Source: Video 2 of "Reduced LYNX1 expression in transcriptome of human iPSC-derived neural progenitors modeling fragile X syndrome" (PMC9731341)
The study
The authors compare neural progenitors made from induced pluripotent stem cells of males with fragile X syndrome (FXS, lacking the protein FMRP) and of control males. Progenitors are grown as free-floating balls, called neurospheres, then plated in medium without mitogens so that they attach and differentiate.

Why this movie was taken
It is one of a set showing representative neurospheres from one control line (HEL11.4) and two FXS lines (HEL70.3 and HEL100.1), each untreated or given a neutralizing antibody against tissue plasminogen activator (tPA; 200 ng/ml, added after plating). The file does not say which line or treatment this is. It is a single-panel, label-free phase contrast time-lapse from an automated incubator microscope (Cell-IQ), with no fluorescent marker. Recording began 2.5 h after plating and covered about the first day; 56 frames. The frame interval is not stated, and there is no printed clock or scale bar.

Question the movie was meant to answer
How do a plated neurosphere and the cells at its edge change in shape and extent during the first day, for comparison across cell lines and with or without tPA blocking?

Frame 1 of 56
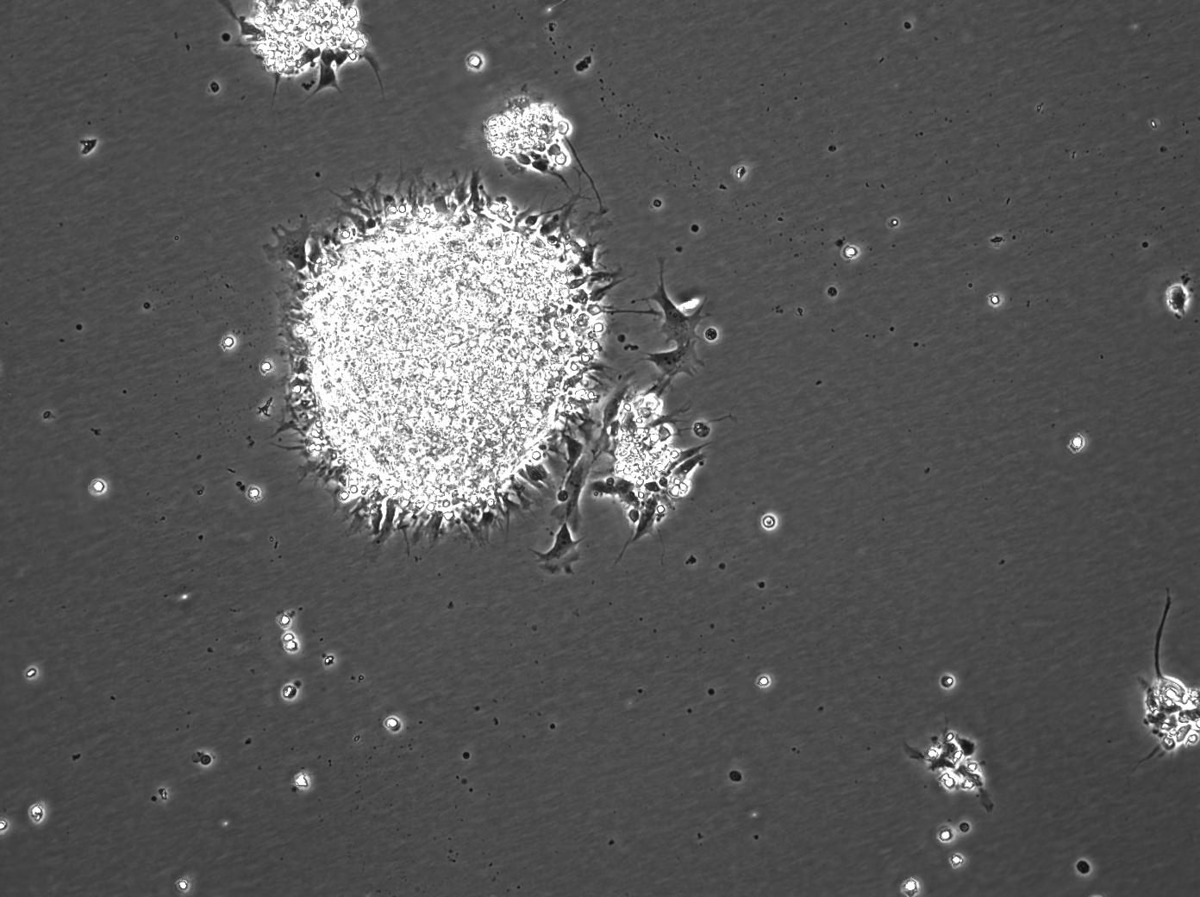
The neurosphere is a ball of human neural progenitors, probably already mixed with some early neurons, that has been moved from floating growth onto an adhesive surface without mitogens. In such cultures, cells at the base grip the substrate through integrins, extend actin-driven protrusions and crawl outward; radial glia-like processes usually come first, and neurons later migrate along them. FMRP restrains translation of many mRNAs that shape the cytoskeleton and adhesion. tPA, a secreted protease, activates plasmin, which can loosen matrix, and it also signals through cell-surface receptors. The comparison therefore asks whether losing FMRP or blocking tPA alters this outgrowth, though this file's line and treatment are unknown.

At about 2.5 h after plating, the large sphere has already attached and its rim is starting to spread. Its core is still a thick, phase-bright mass of packed cells, while a narrow fringe of flattened, phase-dark cells sends short, pointed processes outward around nearly the whole circumference. A few spread, multipolar cells lie beyond one flank, near a small satellite aggregate, and could have come from either. Other small aggregates are attaching too, some with a long thin process. Scattered round, bright single cells have not spread and may be loosely attached or dying.

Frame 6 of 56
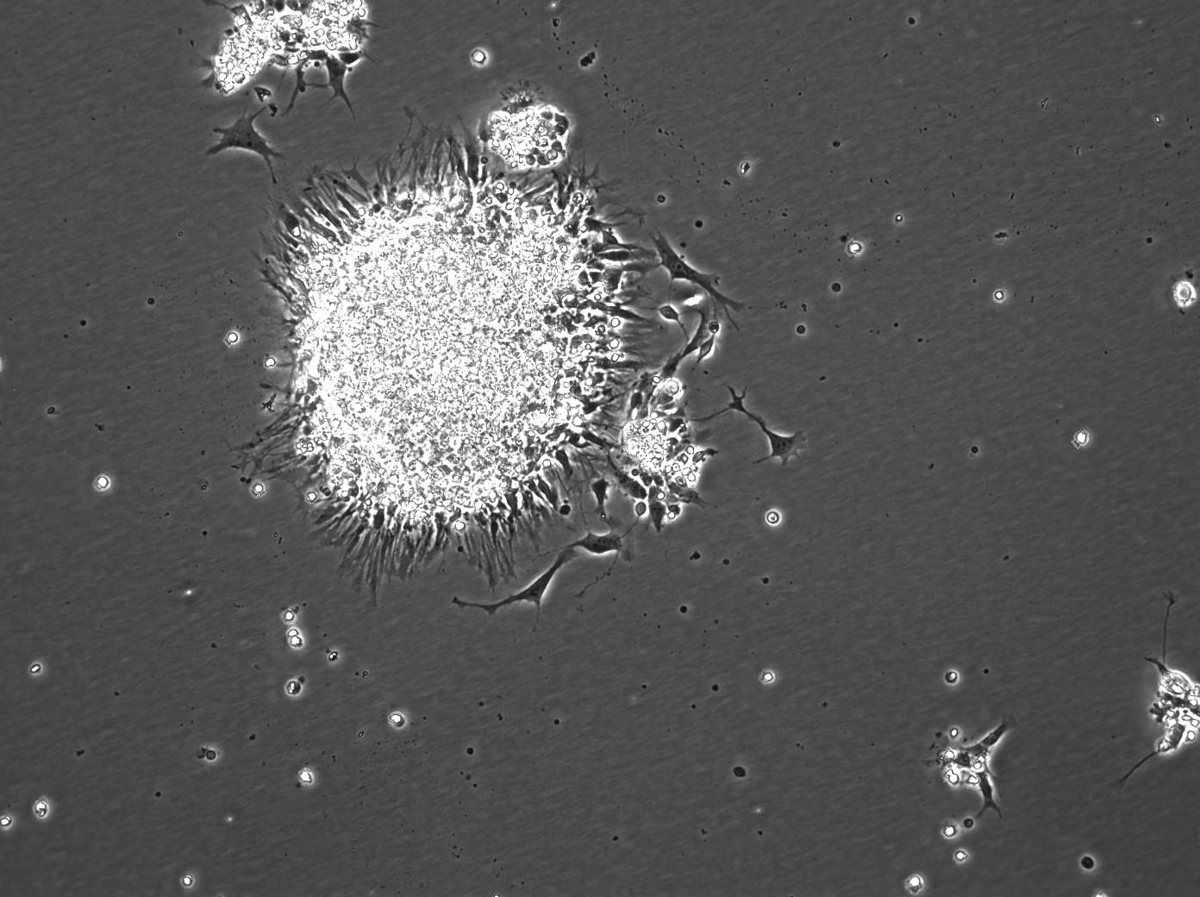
The neurosphere is turning its short fringe into a radial outgrowth zone. Around much of the rim, cells have stretched into long, closely aligned processes that still join the mass at their base, roughly doubling the fringe's reach in places. Actin-driven protrusion and new integrin adhesions probably pull them outward, while crowding and contact with neighbours bias them toward free substrate. On the flank facing the satellite aggregate, cell bodies as well as processes have moved out, so the packed edge is loosening into separate cells. The thick core is already spreading too: its packed area has grown by roughly a tenth, although it stays many cells deep.

Some cells already migrate alone. One flattened cell left the rim and crawled toward the neighbouring aggregate without reaching it, showing that the sphere itself supplies such cells. Others left the gap beside the satellite, extending and retracting processes as they turned. A small, oval cell with a thin process beyond that flank could be a young neuron, though shape alone cannot prove it. The rounded single cells have stayed put, consistent with failed spreading or death.

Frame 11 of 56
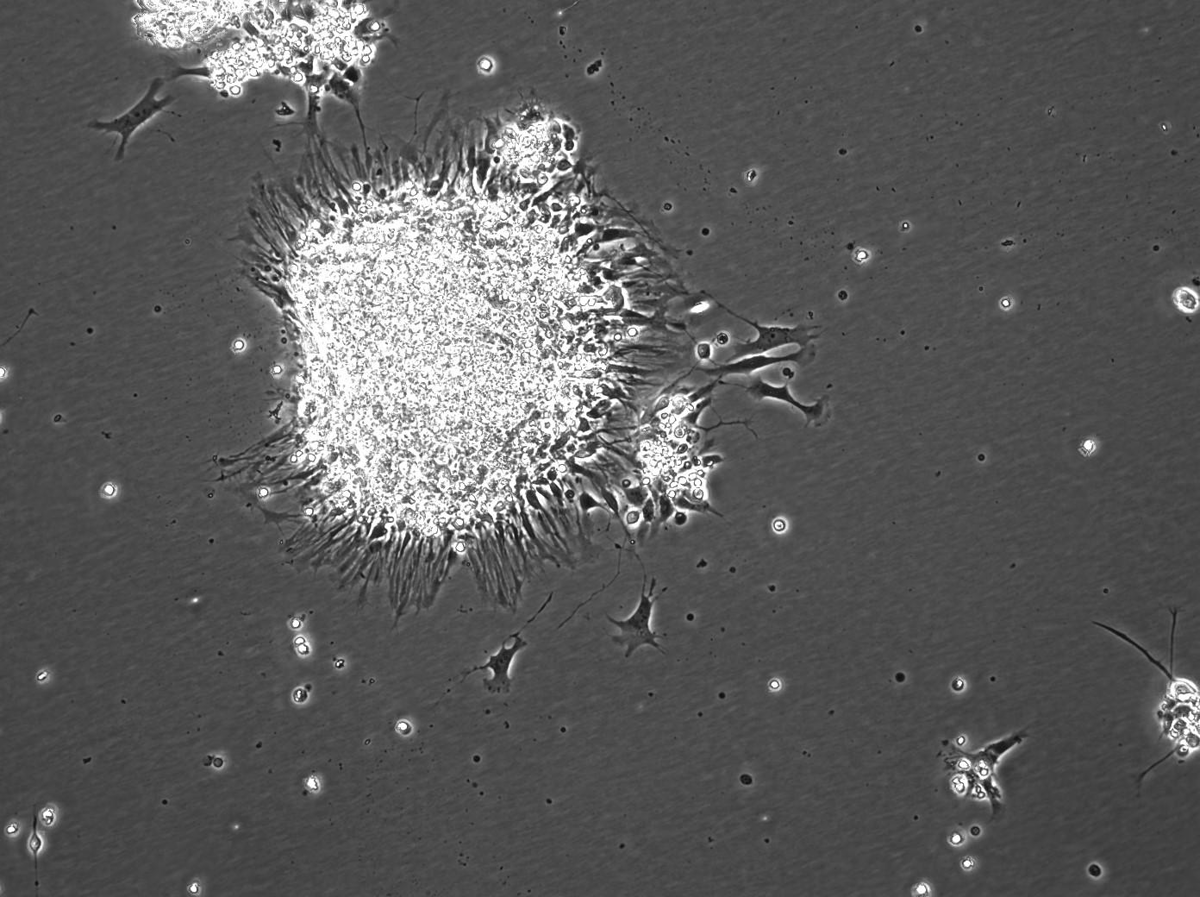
The neurosphere's outgrowth is being built unevenly. On the flank facing the satellite, cells have continued to move out behind their processes, and aligned cells now nearly fill the gap between the two. Along the lower and upper-left rim the fringe has lengthened by about a third, whereas the rim between them has gained nothing. The core stays thick while its packed area keeps widening. The small aggregate at the sphere's edge has also become bridged to it by spread cells, probably through new cell-cell adhesions. The aggregate has barely moved, so the sphere is growing up to it rather than drawing it in. A second mass arrived beside the upper aggregate late in the interval, probably drifting.

The free cells repeatedly switch between stretched and compact, multipolar forms, consistent with cycles of protrusion, adhesion and rear release. The two below the sphere separated and moved farther away; beyond the active flank, three elongated cells came together, and one reached there after turning back past the satellite. The oval, neuron-like cell has held its place: its body has become rounder but it keeps a thin process, while a separate dark, rounded body has come to lie beside it. Its neuronal identity remains unproven.

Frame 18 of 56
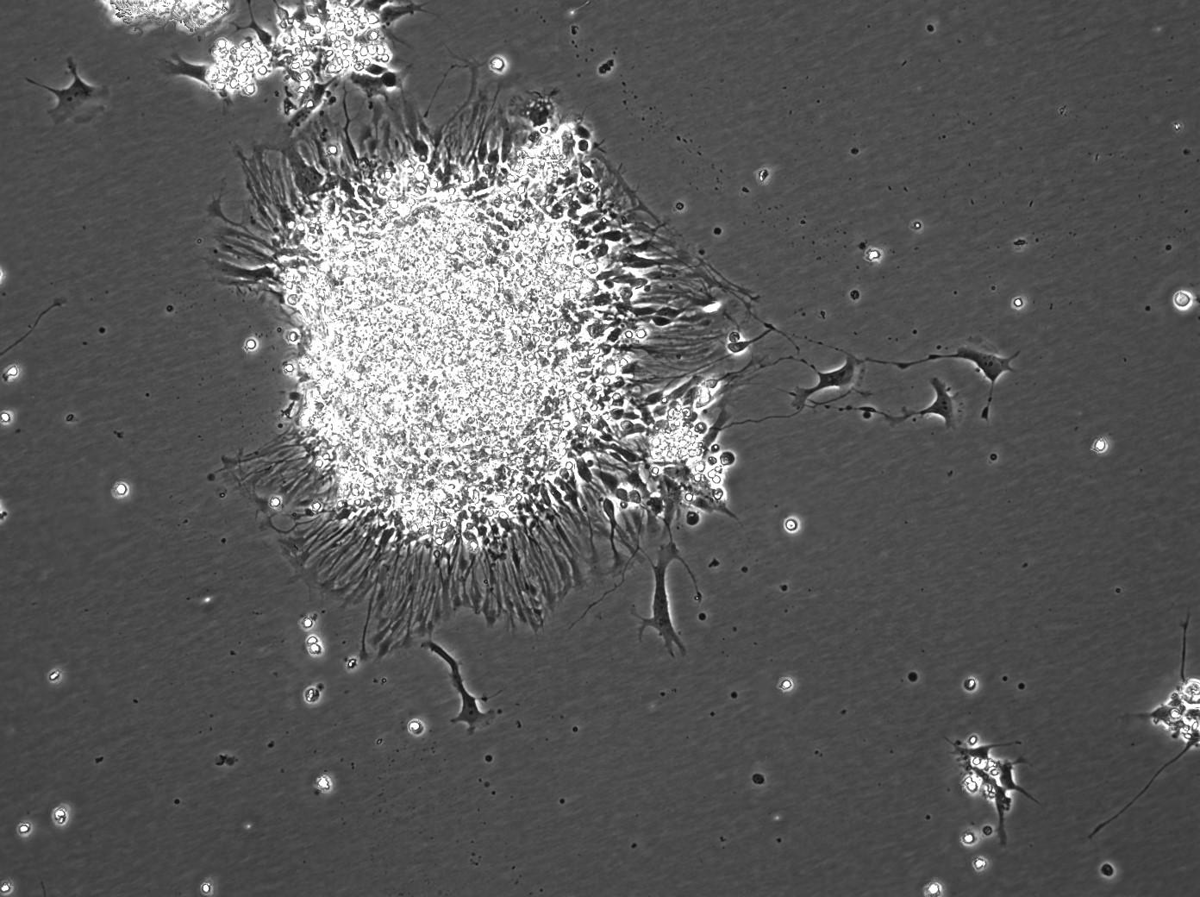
The neurosphere is still feeding its radial outgrowth. Processes have become longer and denser along its lower and upper rims, with the lower fringe gaining about half its previous length, and on the active flank more cell bodies sit out among them. Part of the opposite rim remains almost bare, so adhesion or migration is not uniform. The gap to the small upper aggregate has filled with packed cells, so it now forms a lobe of the sphere. The aggregate itself has hardly shifted, which means that cells spreading from the sphere closed the gap rather than contraction pulling it in.

Beyond the active flank, the three elongated cells have advanced as a loose chain, trailing thin, beaded processes that link them to one another and to the sphere. These may be retraction fibres, or processes of other cells used as a track; neuronal identity is unproven. The two free cells below now extend back toward the rim, so migration is not simply outward; matrix cues or contact could be turning them.

The large mass near the upper aggregate shifts to and fro, supporting passive drift of an unattached sphere rather than cell-driven pulling.

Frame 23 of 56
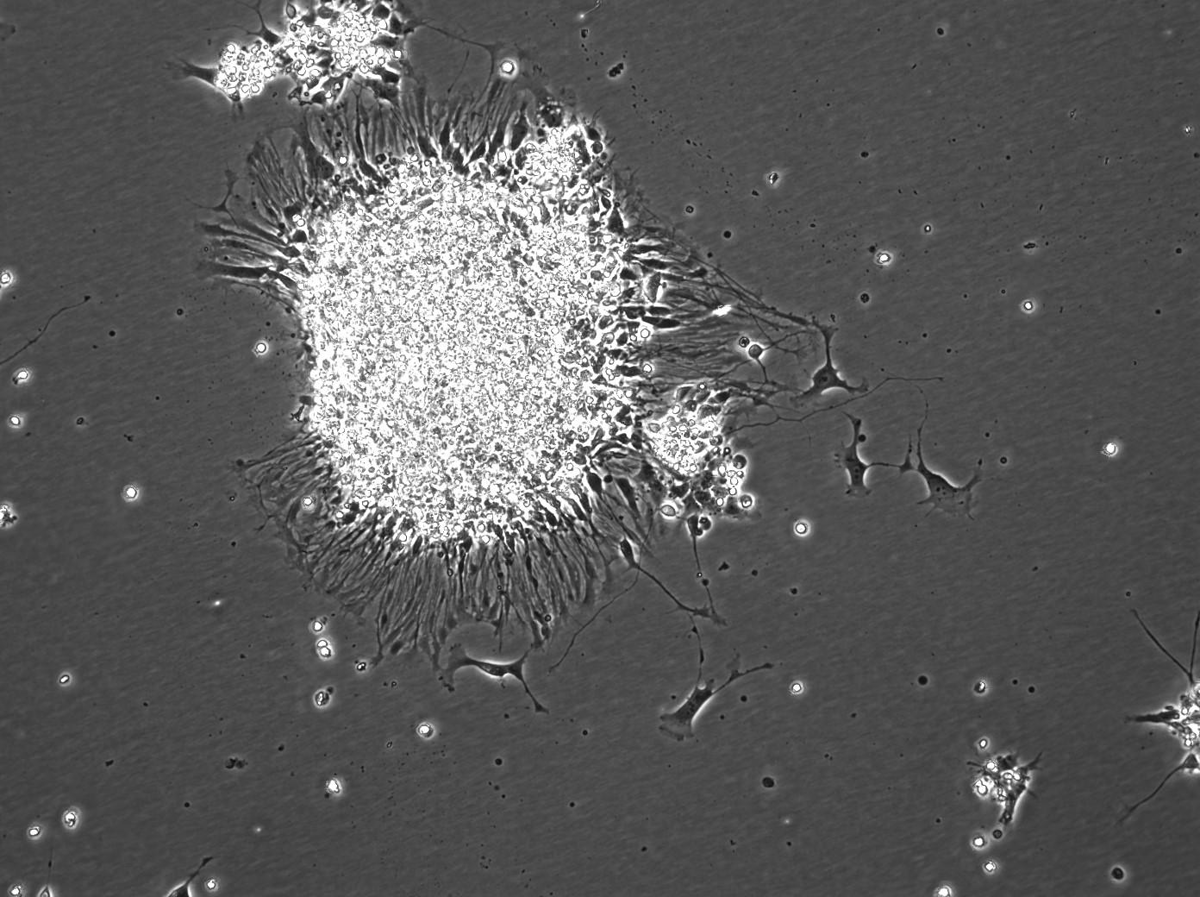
The neurosphere's radial outgrowth is now maturing more than lengthening. The lower processes barely gain reach and the upper-left ones extend further. The core still widens slightly along its upper side, where packed cells are probably spreading behind the anchored fringe; on the active flank its packed edge has not advanced, because cells leave there as separate bodies and processes. The opposite rim stays almost bare. The small upper aggregate persists as a distinct lobe of the mass.

Migrating cells are turning rather than steadily dispersing. The chain has broken up: its rear cell holds position, now joined to the fringe by a bundle of thin processes, while the two leaders halted and swung sideways together. Of the cells below, one now lies along the fringe tips. The other crawled away trailing a thin process, near which a rim cell has extended a long process. Contact and residual adhesive tracks probably guide these choices. The lone cell at upper left crawled up past the drifting mass, on the side away from the upper aggregate, and out of view, so it did not join that aggregate.

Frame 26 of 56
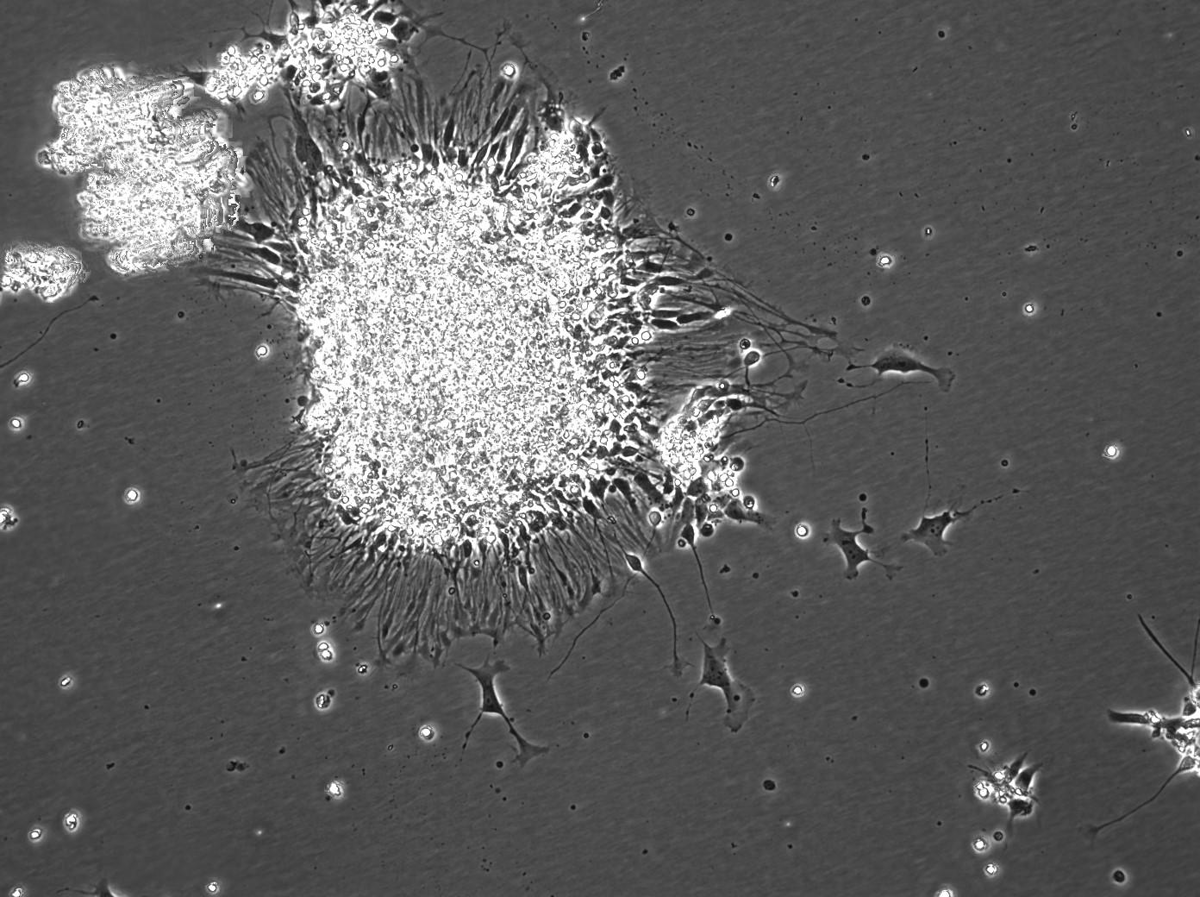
The sphere's outgrowth is now nearly steady, while the cells around it keep exploring. The fringe reaches about as far as before on most sides and the core is unchanged. The satellite also holds its balance: flattened cells lie along its lower margin, but its bright packed centre keeps about the same size, so cell-cell cohesion still resists spreading there.

The rear chain cell has released the fringe bundle and crawled outward along the thin strand beyond it. The bundle stayed in place, suggesting that it belongs largely to fringe cells. The two former leaders lost their link and moved farther sideways; one left a straight, beaded thread where its process had been, as expected of a retraction fibre.

Both lower cells again reversed. One left the fringe tips, compacted, then re-extended toward them. The other crawled away on a lengthening tail, then quickly returned toward the rim, perhaps through tail contraction or by following its own track.

A large mass drifted in over the upper-left fringe; overlap there is not evidence of fusion.

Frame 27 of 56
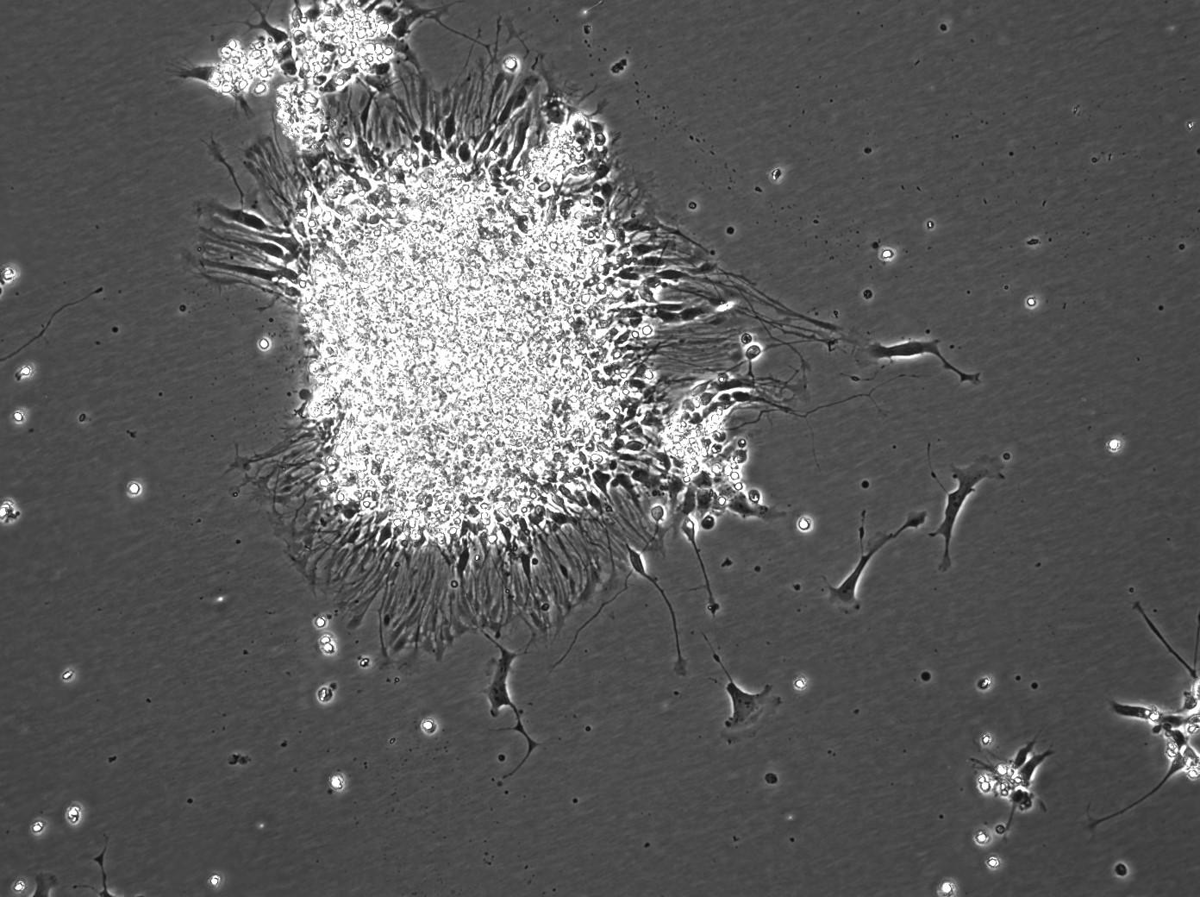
The sphere's outgrowth holds steady while its free cells go on reversing. The large mass has left the upper-left flank, exposing an intact fan of aligned processes and one separate, fan-tipped process. The mass therefore never bonded firmly to these cells, which supports passive drift. A small bright clump now sits between the upper aggregate and the sphere, over a flat cell seen before; it was probably shed by the mass or carried in, and whether it has adhered is unclear.

The lower cell nearest the fringe has moved rimward, and its leading process touches the tips. Its neighbour has turned outward again, with a broad leading edge and a thin tail pointing back toward the rim, so its return was only brief. Both former leaders have changed from multipolar to elongated, probably as one protrusion outcompetes the others. The rear chain cell has narrowed with little net movement, consistent with stronger contractility or reduced spreading.

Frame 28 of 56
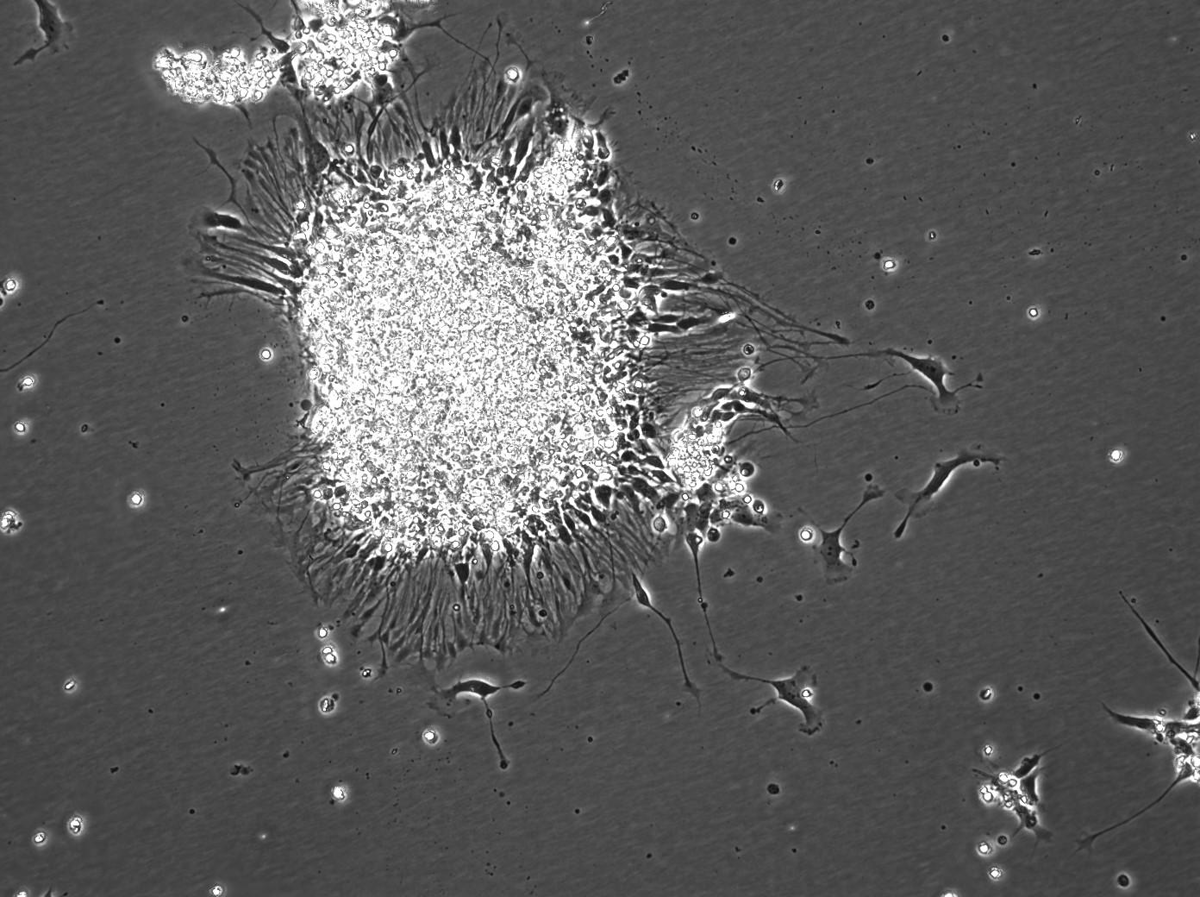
The sphere's overall outgrowth holds steady, but individual rim cells are now moving their bodies out along established processes. Below the active flank, a slender rim cell has shifted outward while its leading process advanced a little. Its neighbour's process lengthened clearly and now meets the tail of the outward-crawling free cell. In the upper-left fan, one cell body has also slid toward the tips. This resembles the translocation seen in other neural progenitors and young neurons, where actomyosin and microtubule motors probably bring the nucleus forward, but identity remains unproven.

The rear chain cell has moved outward and become multipolar, with one tail reaching the fringe bundle and another lying along the strand, so its release was incomplete or it has reconnected. The lower cell has swung round to lie along the fringe tips. One former leader has compacted while the other stays stretched, so neither shape is stable.

The clump over the upper-left fringe has gone, exposing the flat cell beneath, so it had not adhered firmly.

